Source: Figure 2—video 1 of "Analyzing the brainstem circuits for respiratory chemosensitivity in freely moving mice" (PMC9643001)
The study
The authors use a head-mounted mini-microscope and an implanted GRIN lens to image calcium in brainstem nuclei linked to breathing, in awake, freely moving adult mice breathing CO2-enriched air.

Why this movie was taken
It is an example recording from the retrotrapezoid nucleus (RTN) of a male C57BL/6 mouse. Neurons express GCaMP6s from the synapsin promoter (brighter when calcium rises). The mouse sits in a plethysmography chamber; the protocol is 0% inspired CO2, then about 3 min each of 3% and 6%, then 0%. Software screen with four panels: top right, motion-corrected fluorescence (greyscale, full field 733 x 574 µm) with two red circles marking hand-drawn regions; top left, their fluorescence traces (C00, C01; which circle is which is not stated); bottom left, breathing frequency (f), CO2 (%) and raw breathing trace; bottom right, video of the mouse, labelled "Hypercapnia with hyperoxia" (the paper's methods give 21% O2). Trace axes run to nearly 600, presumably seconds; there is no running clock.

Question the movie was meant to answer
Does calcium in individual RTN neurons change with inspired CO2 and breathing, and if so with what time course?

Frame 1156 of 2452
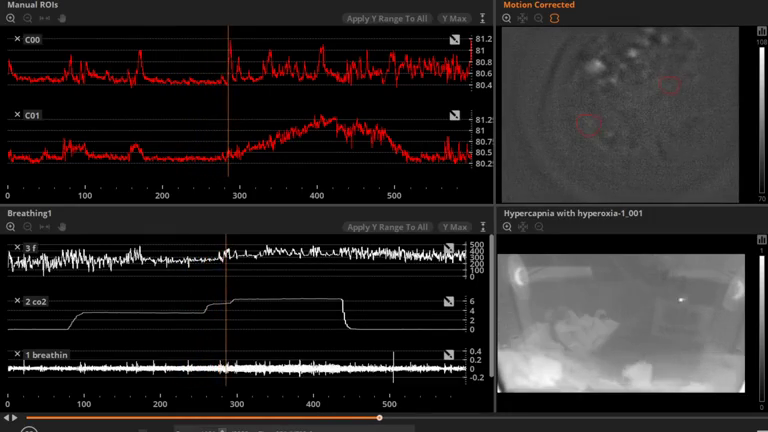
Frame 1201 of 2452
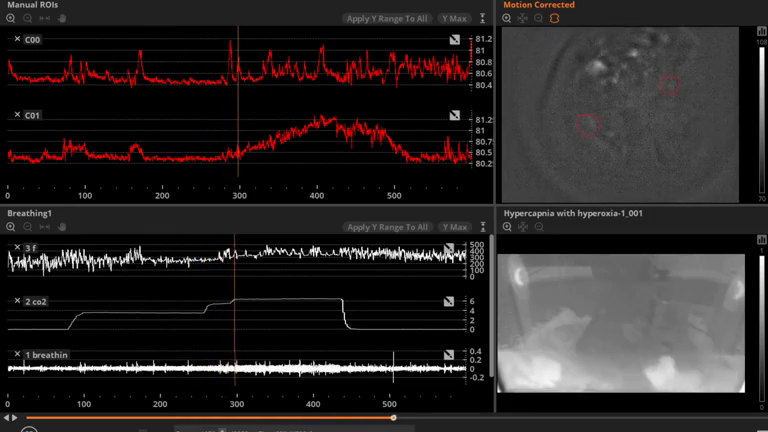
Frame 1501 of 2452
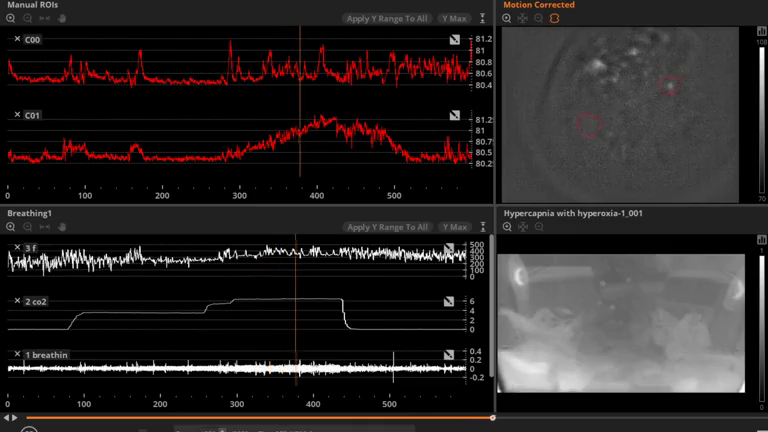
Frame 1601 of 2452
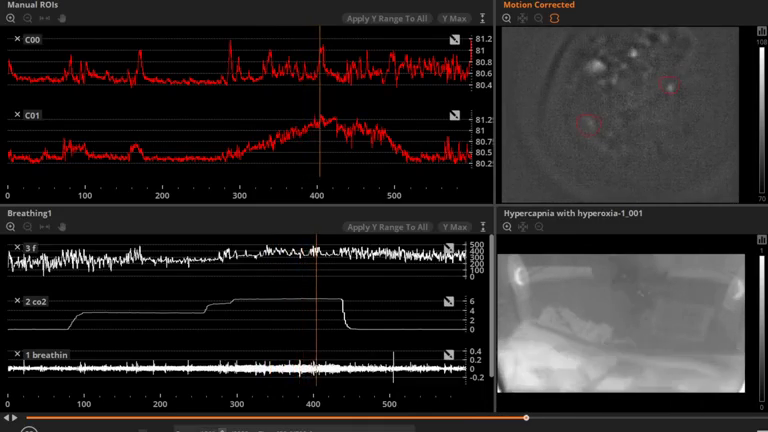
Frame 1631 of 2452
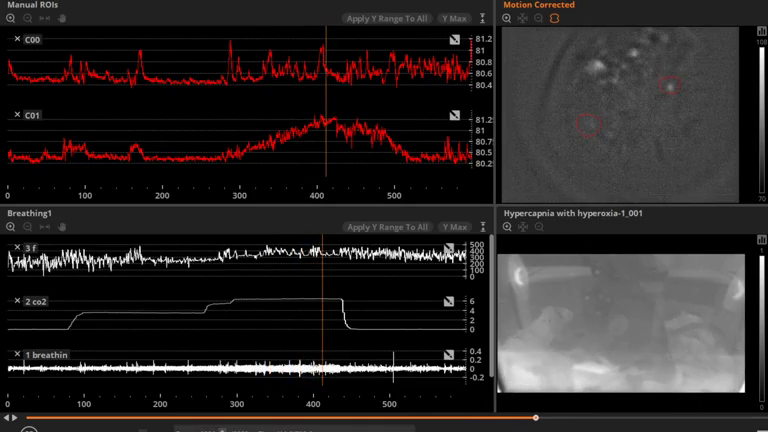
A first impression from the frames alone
C01 integrates and holds rather than simply filtering CO2: near-straight ramp, raised shoulder, then a steep fall. Seen: inspired CO2 is fixed near 6% from about 297 s, yet C01 climbs almost linearly to about 400-425 s. After withdrawal near 438 s it is still near 90% of peak at 450-456 s, drifts slowly, and then loses most of its signal between about 488 and 510 s. Inference: washout into one well-mixed compartment should fall fastest just after gas removal, so a shoulder followed by a steep drop does not fit a neuron that reads such a signal linearly. Saturation above a threshold, persistent network drive or a self-sustaining excited state could produce it. The near-linear rise argues against simple saturation. Optical steps near 425 s and 436-445 s make the exact shape uncertain.

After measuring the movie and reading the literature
A brainstem cell's brightness briefly outlasts carbon dioxide
In one recording, a carbon dioxide-responsive brainstem cell brightened slowly, stayed fairly bright for about a minute after the gas was switched off and then dimmed quickly, a shape that ordinary gas delay plus a response threshold can largely reproduce, so a special "holding" mechanism is not shown.

What cannot be tested comes first. This is one cell, one CO2 pulse and one mouse, with no tissue pH, so the drive on the cell at switch-on and switch-off is unknown.

C01 is the right-hand circled cell in the retrotrapezoid nucleus. The first reader saw it climb nearly straight under 6% CO2, stay raised after withdrawal and then fall steeply, and proposed that it integrates and holds.

The shape is real. After realigning frames on a separate cluster and subtracting local background, C01 was 1.01 of its peak at 410-420 s, 0.77 at 450-460 s, 0.61 at 480-490 s and 0.02 at 510-520 s. The slope went from -0.39 to -2.04 % per second at 486 s; on the screen trace the change is similar but the intervals overlap. An exponential fits worst. Neither reference cell falls with C01, although one is low during the shoulder, so its height is uncertain. The dip at 436-446 s is at least partly movement.

Timing needs correcting. The analyser lagged by 15-20 s and sampled gas before a 0.5 L chamber. Figure 2F places the switches near 240 and 420 s. The cell was slow to switch on too: half-rise at about 108 s, half-fall at about 69 s. That alone does not exclude holding.

The better test is whether it switches off at a lower drive than it switched on. In eight fits, one-stage models needed no lower off-threshold (0 of 4 improved). Three-stage models preferred one by 2-3 BIC units under a lenient sample size; after allowing for autocorrelation, 0 of 8 favoured it. Against my reading, single-threshold models put half-fall 1-10 s too early in 8 of 8 and miss the peak. An added post-CO2 bump helps in 8 of 8 leniently but 1 of 8 strictly. Rebound in adapting cells makes it plausible; silence after 510 s while movement continued argues against arousal alone.

None of four other movies shows the sequence. Two of four RTN graded cells, by eye, have a raised post-CO2 signal gone by about 95 s.

The paper plots this trace (Figure 2F) but, in the passages read, only says graded cells return to baseline. Observation confirmed; integrate-and-hold not supported, though not excluded. Repeated pulses with ventral medullary pH would decide.

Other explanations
1. Post-CO2 rebound or network drive added to a CO2 tail (about 35% as a real component). For: adapting cells rise after withdrawal; body motion resumes near 435 s; an added bump lowers BIC in 8 of 8 versions with n/4. Against: with autocorrelation-based sample size only 1 of 8 favours it, and the one large gain (24 units) falls to 3 when the motion window is left out; motion continues after 510 s while C01 is at baseline.
2. Self-sustaining or bistable state, the first reader's idea (about 15%). For: slow phase then a roughly fivefold steeper fall on the realigned signal; three-stage fits prefer a lower off-threshold by 2-3 BIC units; half-fall later than single-threshold fits. Against: one-stage fits need no hysteresis; 0 of 8 favour it after correcting for autocorrelation. n = 1.
3. Motion or focus artefact as the whole explanation (about 5%). For: the 436-446 s dip coincides with shifts; bright cell 2 changes across the shoulder. Against: shoulder and fall survive realignment, and neither reference cell falls with C01.
4. Linear one-compartment readout: poor. It gives 0.51 at 480 s and 0.18 at 515 s against 0.61 and 0.02, and needs a large negative offset.
5. Slow GCaMP6s decay: too fast (seconds; established knowledge), not tested here.

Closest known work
PMC9643001 (source, opened): nearest; plots this very trace. Left over: a quantified motion-corrected off-phase and a threshold test. 
PMC10773801 (opened, passages): same method and E_G/E_A classes in epilepsy; rebound is defined for adapting and inhibited cells; no off-kinetics of graded cells in what I read. 
PMC4193835 (opened, passages): model with RTN drive as a nonlinear function of CO2 in blood and tissue; compatible with the filtered-threshold reading, not a test of it. 
PMC5148032 (opened, passages): CO2-evoked ATP and acetylcholine release at the rat ventral medulla; ATP onset precedes respiratory drive by about 15.5 s; onset side only in what I read. 
Stornetta et al. 2006, cited by the source for a similar time course, was not found in my search and is unread; it could already show this off-phase. 
PMC8169115, PMC11376338, PMC7521922: titles and openings only.

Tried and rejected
CO2 digitisation in a check failed (labels and baseline misread); its fits are discarded and redone in a check. A fixed-disc measure of C01 lost the cell during shifts and gave false drops; replaced by realignment plus local peak search. My earlier argument that half-times alone speak against holding is withdrawn: it does not compare drive levels; the two-threshold test in a check replaces it. My earlier BIC gain for a bump (11 units) is not robust to autocorrelation. Timing correction is not decisive: one- and three-stage fits to CO2 as displayed are slightly worse (rms 0.097-0.119) than with 17 s correction and 30 s chamber lag (0.094-0.114). The plethysmograph envelope from the screen was coarse and used qualitatively. Searches on off-kinetics and washout found no direct match.

